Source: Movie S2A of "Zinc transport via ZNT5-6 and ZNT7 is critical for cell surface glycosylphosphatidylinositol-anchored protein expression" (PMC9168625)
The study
The authors disrupt the genes for zinc transporters that supply the early secretory pathway, in cultured human cells and in medaka fish (Oryzias latipes), and test what this does to GPI-anchored proteins. In fish they compare the behaviour of larvae carrying different combinations of Znt5 and Znt7 knockout alleles, because zebrafish mutants in GPI-anchor synthesis genes have a known touch-response defect.

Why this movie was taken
It belongs to a set with two films per genotype, one without touch (A) and one with touch by a fine needle (B). This is the untouched film of a medaka heterozygous for both genes (Znt5+/-;Znt7+/-). Single panel, whole animal on a dark background, no label or clock in the frames. No fluorescent reporter is described for this film; the knockout alleles carry eye-expressed mCherry (Znt5) or EGFP (Znt7), used to select fish. Larvae in the matching figure are 7 to 8 days postfertilization; the age here is presumably the same. Frame interval and scale are not stated.

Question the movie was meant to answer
What is the spontaneous, untouched behaviour of a larva of this genotype, including its posture and any movement?

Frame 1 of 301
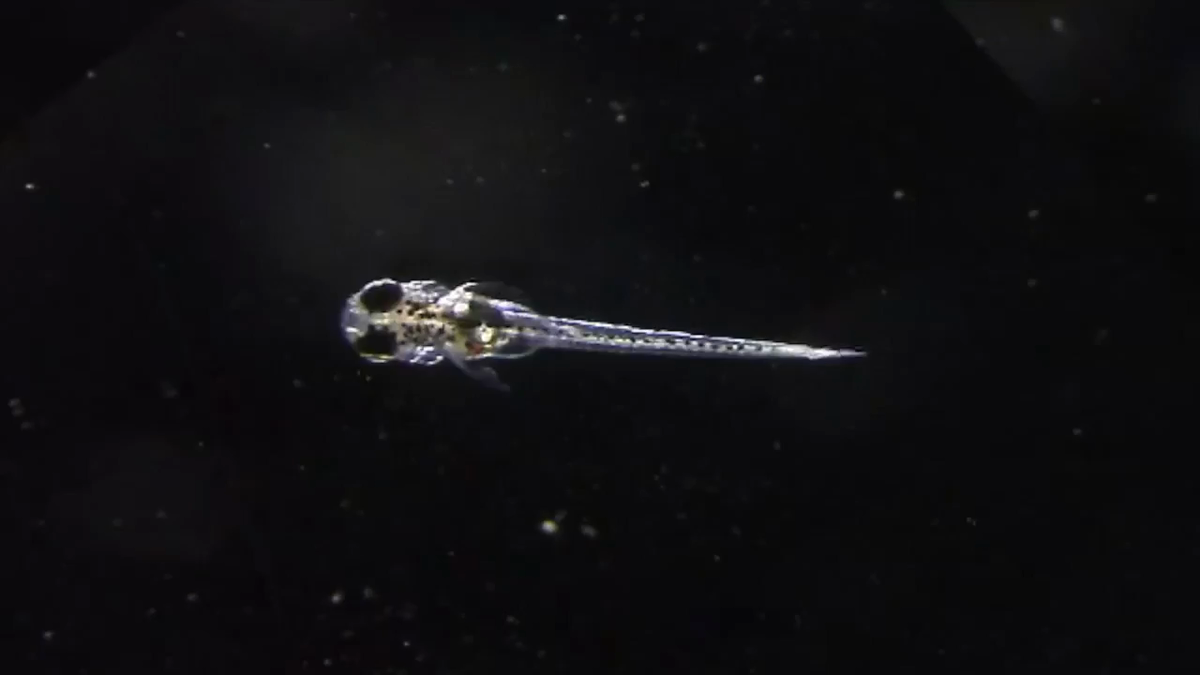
This is a medaka larva carrying one working copy each of Znt5 and Znt7, filmed without touch as a baseline for its genotype. ZNT5-ZNT6 heterodimers and ZNT7 homodimers move zinc into the early secretory pathway, where zinc-requiring enzymes mature, including some that build GPI anchors. These anchors hold many proteins on the cell surface. In zebrafish, loss of GPI-anchor synthesis genes blunts touch responses, partly because sensory neurons carry too little sodium channel at their surface. One copy of each transporter probably suffices, but the film must show that.

Without touch, hindbrain and spinal circuits can still start swimming by alternating contractions of the left and right trunk muscle, while the pectoral fins help with slow movement and stability. The inner ear and vision help keep the back upward.

The larva is holding an upright, straight posture: both pigmented eyes show on either side of the head, melanophores dot the head and run along the back, and the trunk and tail have no bend. The pectoral fins are spread unevenly, one reaching farther from the body, so they may be in mid-stroke or simply held out. A single frame cannot separate rest from gliding, and posture alone does not test touch sensing.

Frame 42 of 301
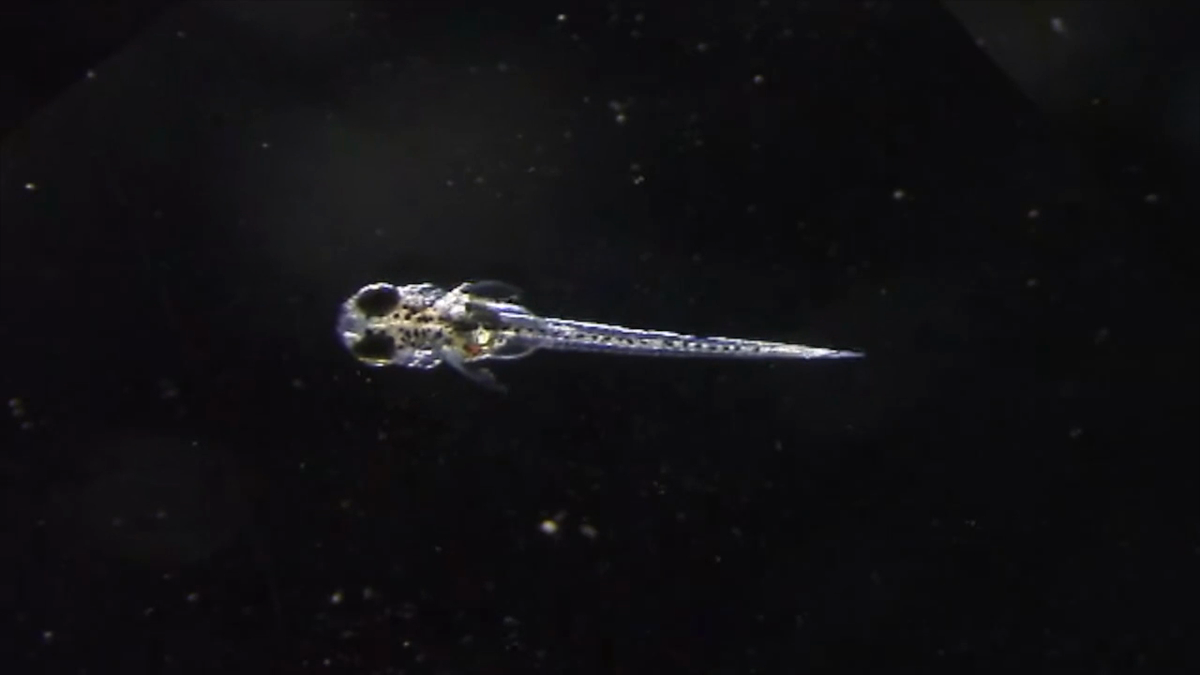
The larva is holding station rather than gliding. Its tail tip stays in nearly the same place against stationary background particles, and its head shifts by only a small fraction of an eye's width. The trunk and tail remain straight, with no bend that would indicate a swimming bout, so the spinal swimming circuits are probably not driving strong alternating contractions of the trunk muscle here.

The pectoral fins stay spread and change outline slightly: the one held closer to the body becomes easier to see, while the other varies a little in shape. Small fin strokes, probably driven by fin motor neurons, could help the fish hover and make fine balance corrections, but water movement or a slight body tilt could also explain these changes. The larva keeps its back upward, consistent with working balance control, though whether it rests on the bottom is unclear. Stillness without touch is not evidence of a touch-response defect.

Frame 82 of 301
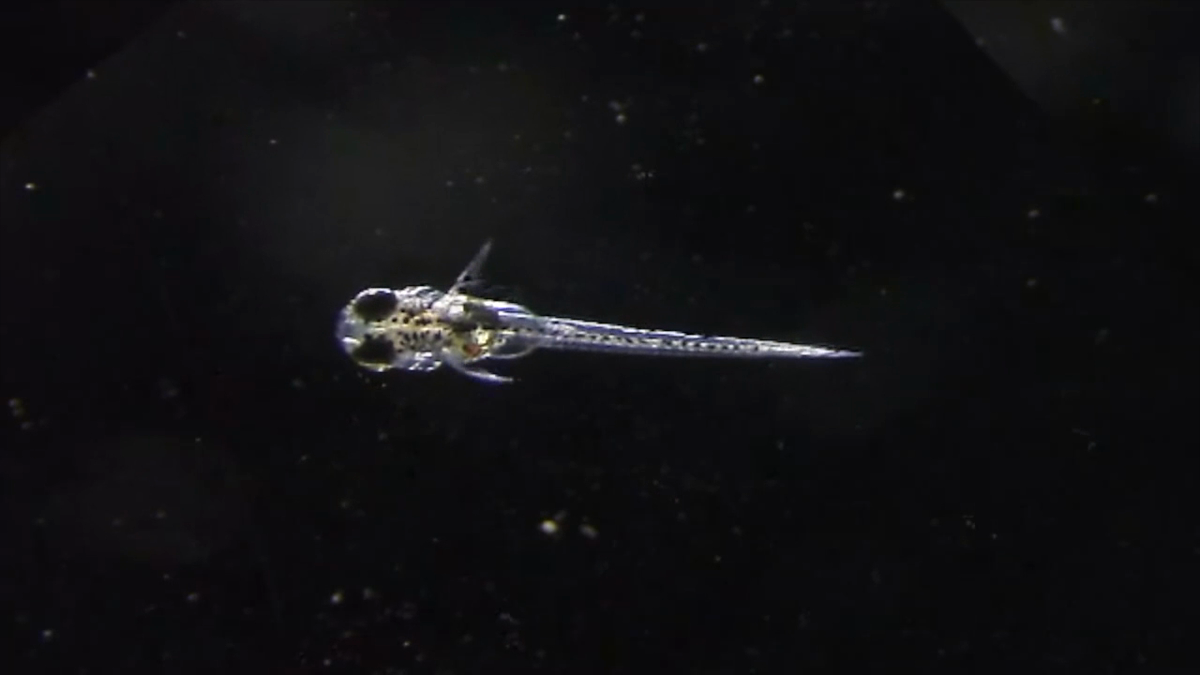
The larva has begun moving its pectoral fins without being touched, while its trunk swimming muscle stays quiet. Both fins are held almost still for most of the interval. Late on, the left fin folds toward the body as the right begins to lift, then the right swings well out from the flank and the left opens slightly again. This large, unequal change is hard to explain by water movement or body tilt, so fin motor neurons are probably driving the abductor and adductor muscles at each fin base. The long hold beforehand argues against the continuous hovering strokes I suggested earlier.

The trunk and tail stay straight, the tail tip stays in place and the head shifts only slightly, so the strokes probably serve balance or a small steering correction, or they precede slow swimming. This larva can therefore move spontaneously, and its stillness was not paralysis. Touch sensing remains untested.

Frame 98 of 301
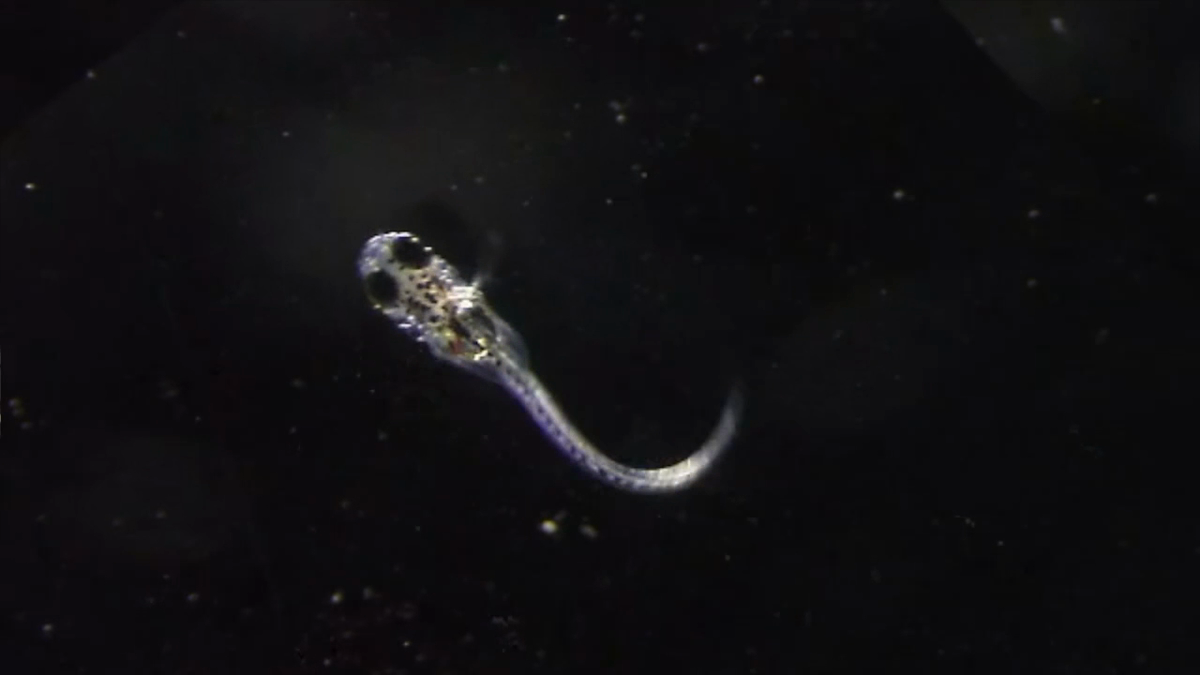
The larva has started a spontaneous turn, and its trunk muscle is now strongly active. The pectoral fins first swap positions: the left sweeps outward while the right folds against the body, and the tail tip curls slightly to the right. In the next distinct image the whole body bends toward its right, and by the end the head has swung about 45 degrees that way. The curve deepens in the tail as the front of the trunk straightens, so the bend is probably travelling tailward. The right fin has reopened during the bend while the left folds in.

Right-sided spinal motor neurons are probably shortening the right trunk muscle in a head-to-tail sequence, while inhibition quiets the left. The snout has turned more than it has advanced, so this stroke mainly reorients the fish.

The fin activity before the bend fits my suggestion of preparation for swimming. No touch is visible and the settled particles do not shift, so a routine turn seems likelier than a Mauthner-driven escape, but unknown timing and unseen vibration leave that open. The back stays upward throughout.

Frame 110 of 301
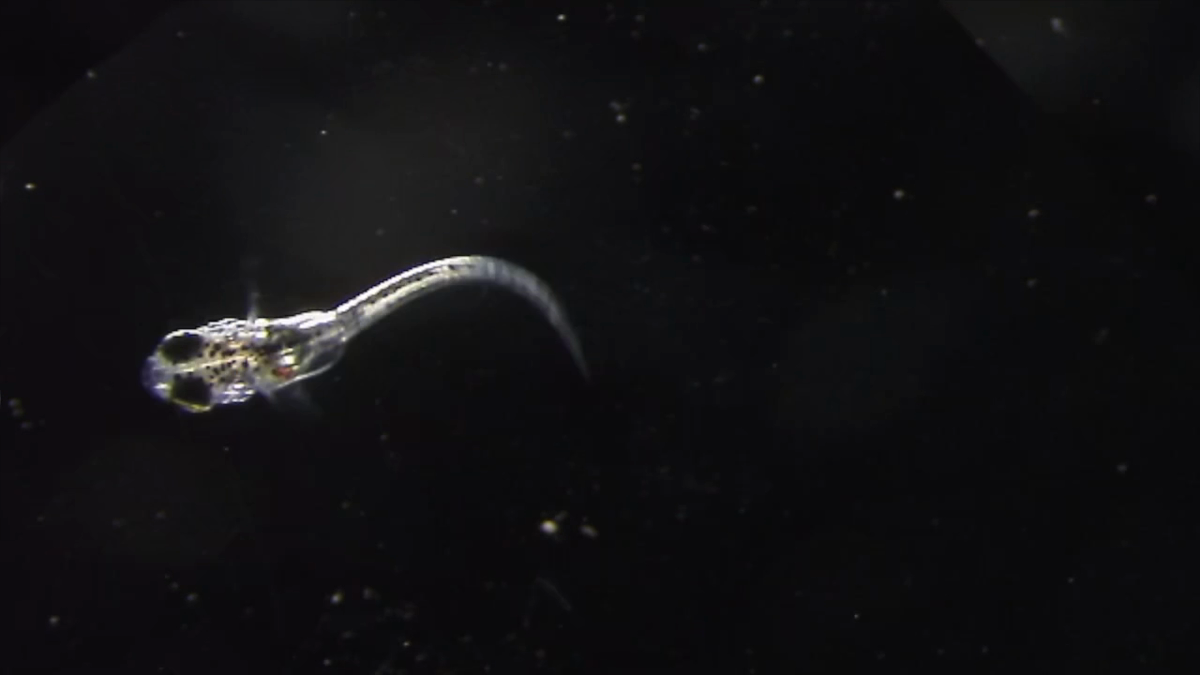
The larva has switched to the opposite trunk stroke and is now swimming forward, still without visible touch. The right-sided tail curl first unwinds until the tail is nearly straight, as the snout creeps forward. The fish then advances about a quarter of a body length, and its tail bends strongly to the left. Left spinal motor neurons have probably taken over, with commissural inhibition quieting the right side, and the tail pushing water sideways and backward would provide thrust.

The head swings left by about as much as it had turned right, returning close to its original heading. The first bend, which on its own mainly turned the fish, therefore looks like the opening stroke of a swimming bout.

Both pectoral fins stand away from the body at the end. In zebrafish larvae, fins beat during slow swimming and are not used in fast escape swimming [PMC3281131], so this bout is probably routine. The back remains upward, and left-right alternation appears intact in this double heterozygote.

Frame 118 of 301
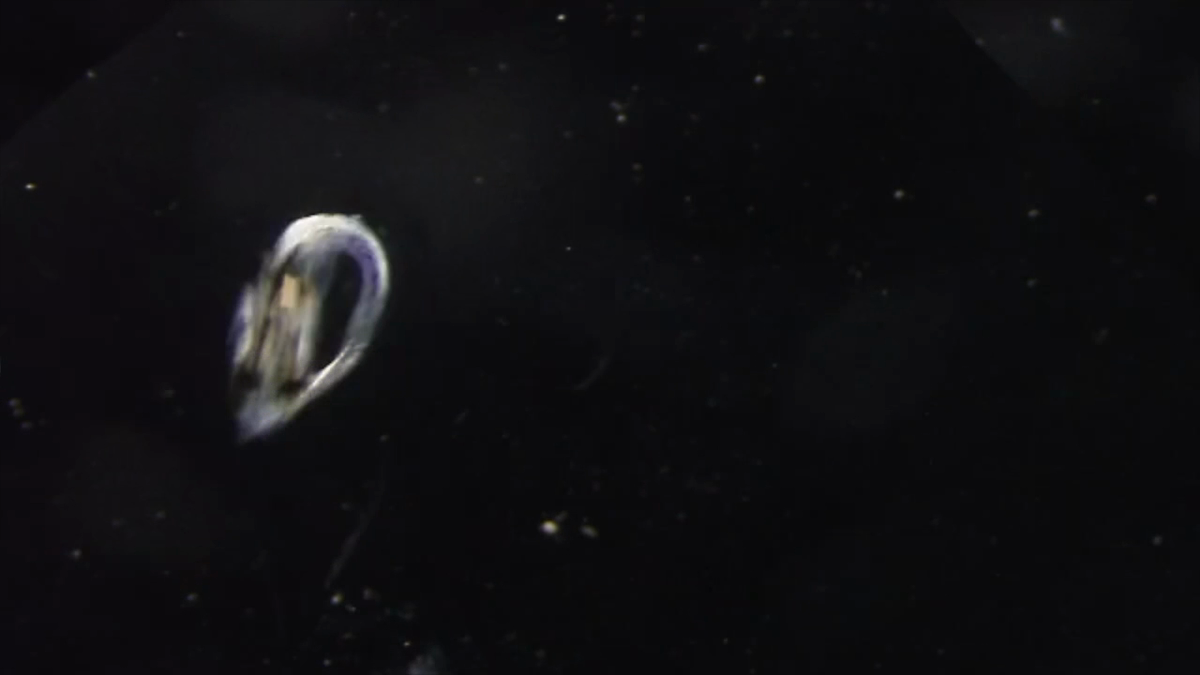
The larva has abruptly folded into a deep left-sided bend, turning far more sharply than in either earlier stroke. The left tail curl first relaxes until the tail is nearly straight, while the snout creeps only slightly forward and both pectoral fins stay out. The head then swings about 70 degrees to the left and the tail wraps around that side until its tip lies beside the snout. Left trunk muscle has probably shortened along most of its length almost at once, with the right side inhibited. Such a bend reorients the fish rather than driving it forward, and the blurred head shows it was still turning fast.

This weakens my reading of a routine bout: in zebrafish larvae, bends this deep are typical of reticulospinal (often Mauthner-driven) startle turns, though large spontaneous turns also occur. No needle is visible, but vibration or a light change cannot be excluded. Trunk muscle output looks strong in this double heterozygote.

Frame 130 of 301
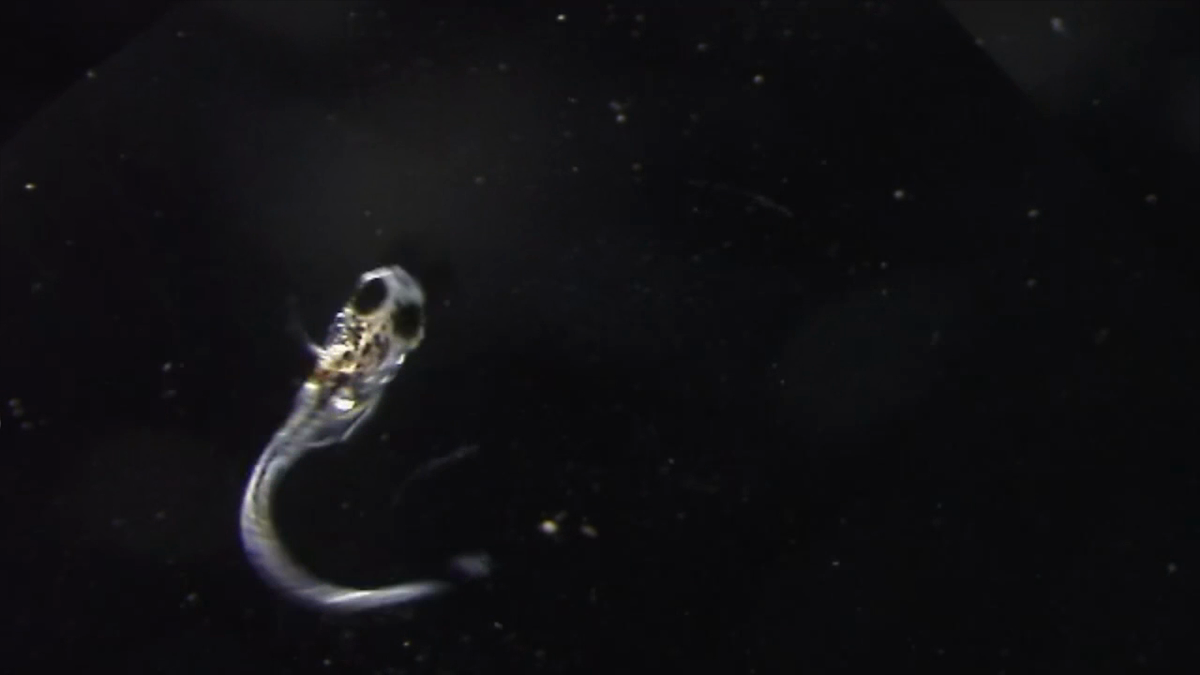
The larva has unfolded from its deep left bend, briefly coasted, and then launched a new turn to the right. The fold opens into a gently curved body facing nearly the opposite way; the reversal falls between successive distinct images, so whether the head kept turning left or swung back is unknown. The trunk then straightens with both pectoral fins spread, and the snout slips slightly backward, so the fins are probably braking while the trunk muscle rests.

The head next swings about 40-45 degrees rightward, with a broad right-sided bend through the trunk and tail. Right spinal motor neurons have probably taken over. The left fin stays out while the right appears folded. That pairing also came just before the first right turn, but the right fin reopened during that bend, so the link between fin and trunk motor commands is not fixed.

This pause and reorientation fit spontaneous manoeuvring, but also a startle turn followed by further swimming. No needle is visible. Strong bends to both sides argue against a one-sided motor deficit in this double heterozygote.

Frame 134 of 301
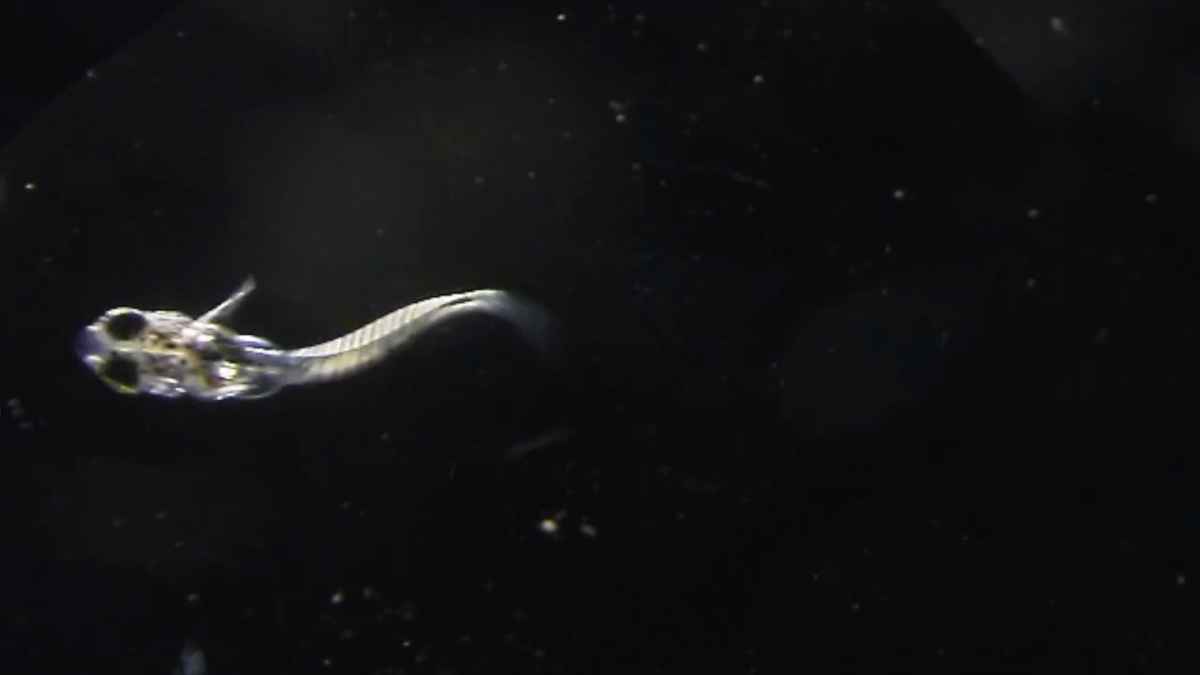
The larva has reversed its right bend into a left turn, and its body now carries a swimming wave. The head ends up about 110 degrees to the left of its last heading, the shorter of two possible swings because the rotation itself was not captured. The trunk forms an S: its front part curves rightward while the tail curls left. This suggests that the left-sided contraction has travelled tailward and a right-sided one has begun behind the head, as expected when spinal circuits alternate sides and delay each successive segment. The repeating stripes along the trunk are the muscle segments that would bend in turn.

The fins have swapped, with the right out and the left apparently folded, mirroring the last right turn. In slow-swimming zebrafish larvae, each fin likewise opens as the tail bends to the other side [PMC3281131], so fin and trunk commands may be coordinated here too.

The gut region has shifted toward the new heading, so some thrust accompanied the rotation. My "new turn to the right" therefore looks more like one stroke in a continuing bout. No needle is visible.

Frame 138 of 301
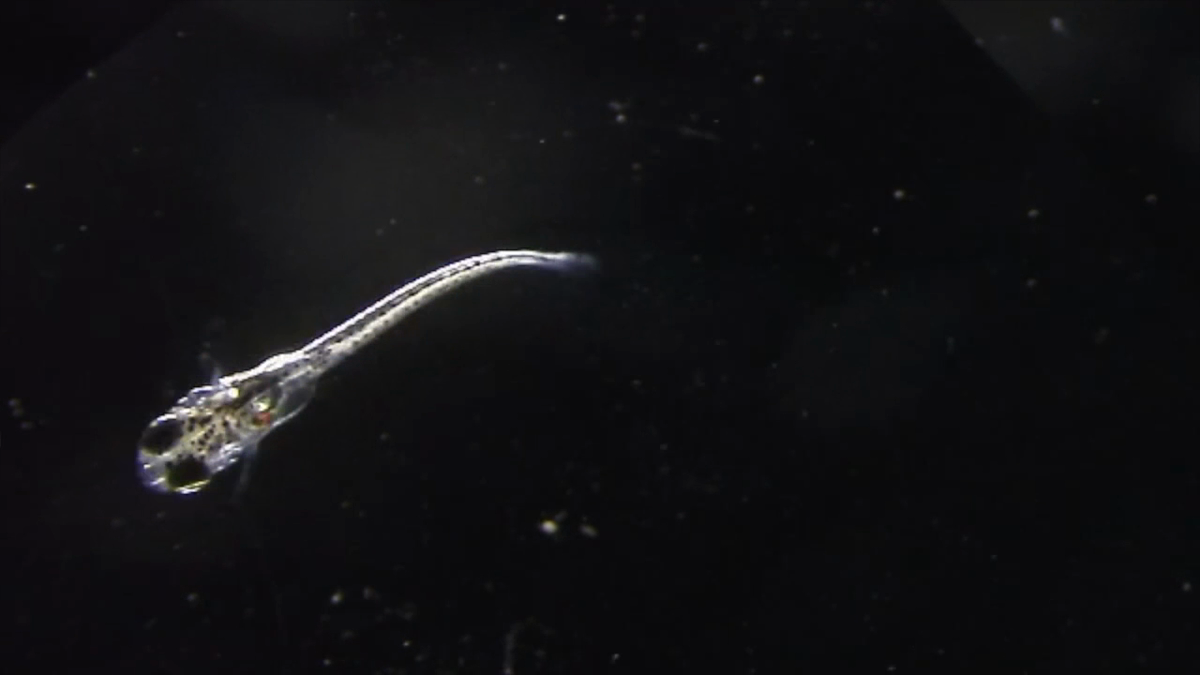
The larva is easing out of its swimming wave and has turned about 35 degrees to its left without gaining ground. The S-shaped trunk has become nearly straight, leaving only a gentle left curve in the tail. The body has pivoted around the gut region, which slips slightly backward. Alternating trunk muscle output is probably weakening, but the turn itself was not captured, so unseen strokes are possible.

Both pectoral fins now stand faintly away from the body instead of one out and one folded. This spread probably helps brake and steady the fish, as in its earlier straight-bodied pause.

Melanophores again line the back and cover the head, showing that the back is uppermost. In my last note the trunk showed its muscle segments but not this dorsal row, so the larva may have been rolled, making my left-right and fin-swap readings less secure. If so, balance reflexes have probably righted it. No needle is visible.

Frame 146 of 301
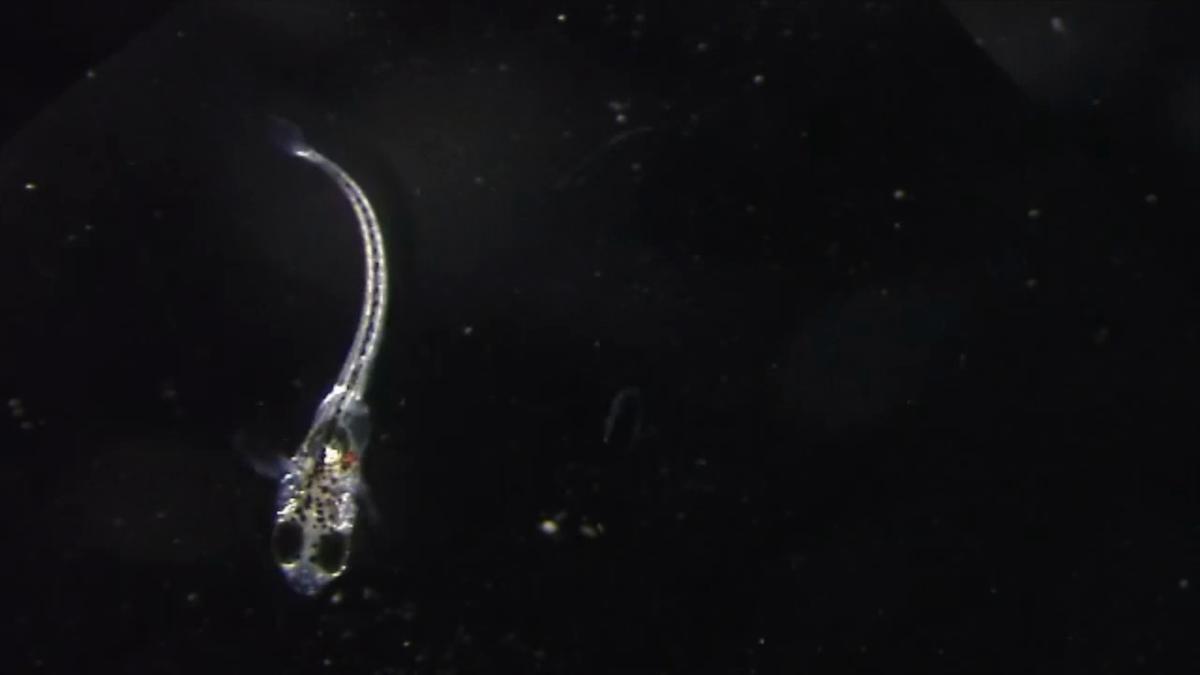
The larva has renewed swimming with another leftward turn, so the easing seen last time was only a lull. First the tail straightens and the head veers slightly left, while the left pectoral fin folds back along the flank. The head then swings further, about 50 degrees left in total, and the tail ends in a broad right-sided curl.

Left trunk muscle probably drove an uncaptured turning stroke, and right spinal motor neurons then took over, as in normal alternation. The gut region shifts left of the old heading and somewhat forward along the new one, so this is mainly reorientation with modest progress.

Fin adductor muscle probably pulled in the left fin, on the inner side of the coming turn. This mirrors the right turns and, with the melanophore-lined back uppermost, gives firmer support for fin-trunk coordination than the possibly rolled posture did. The right fin is now spread widely, perhaps steadying the body. No needle is visible, so touch sensing remains untested.

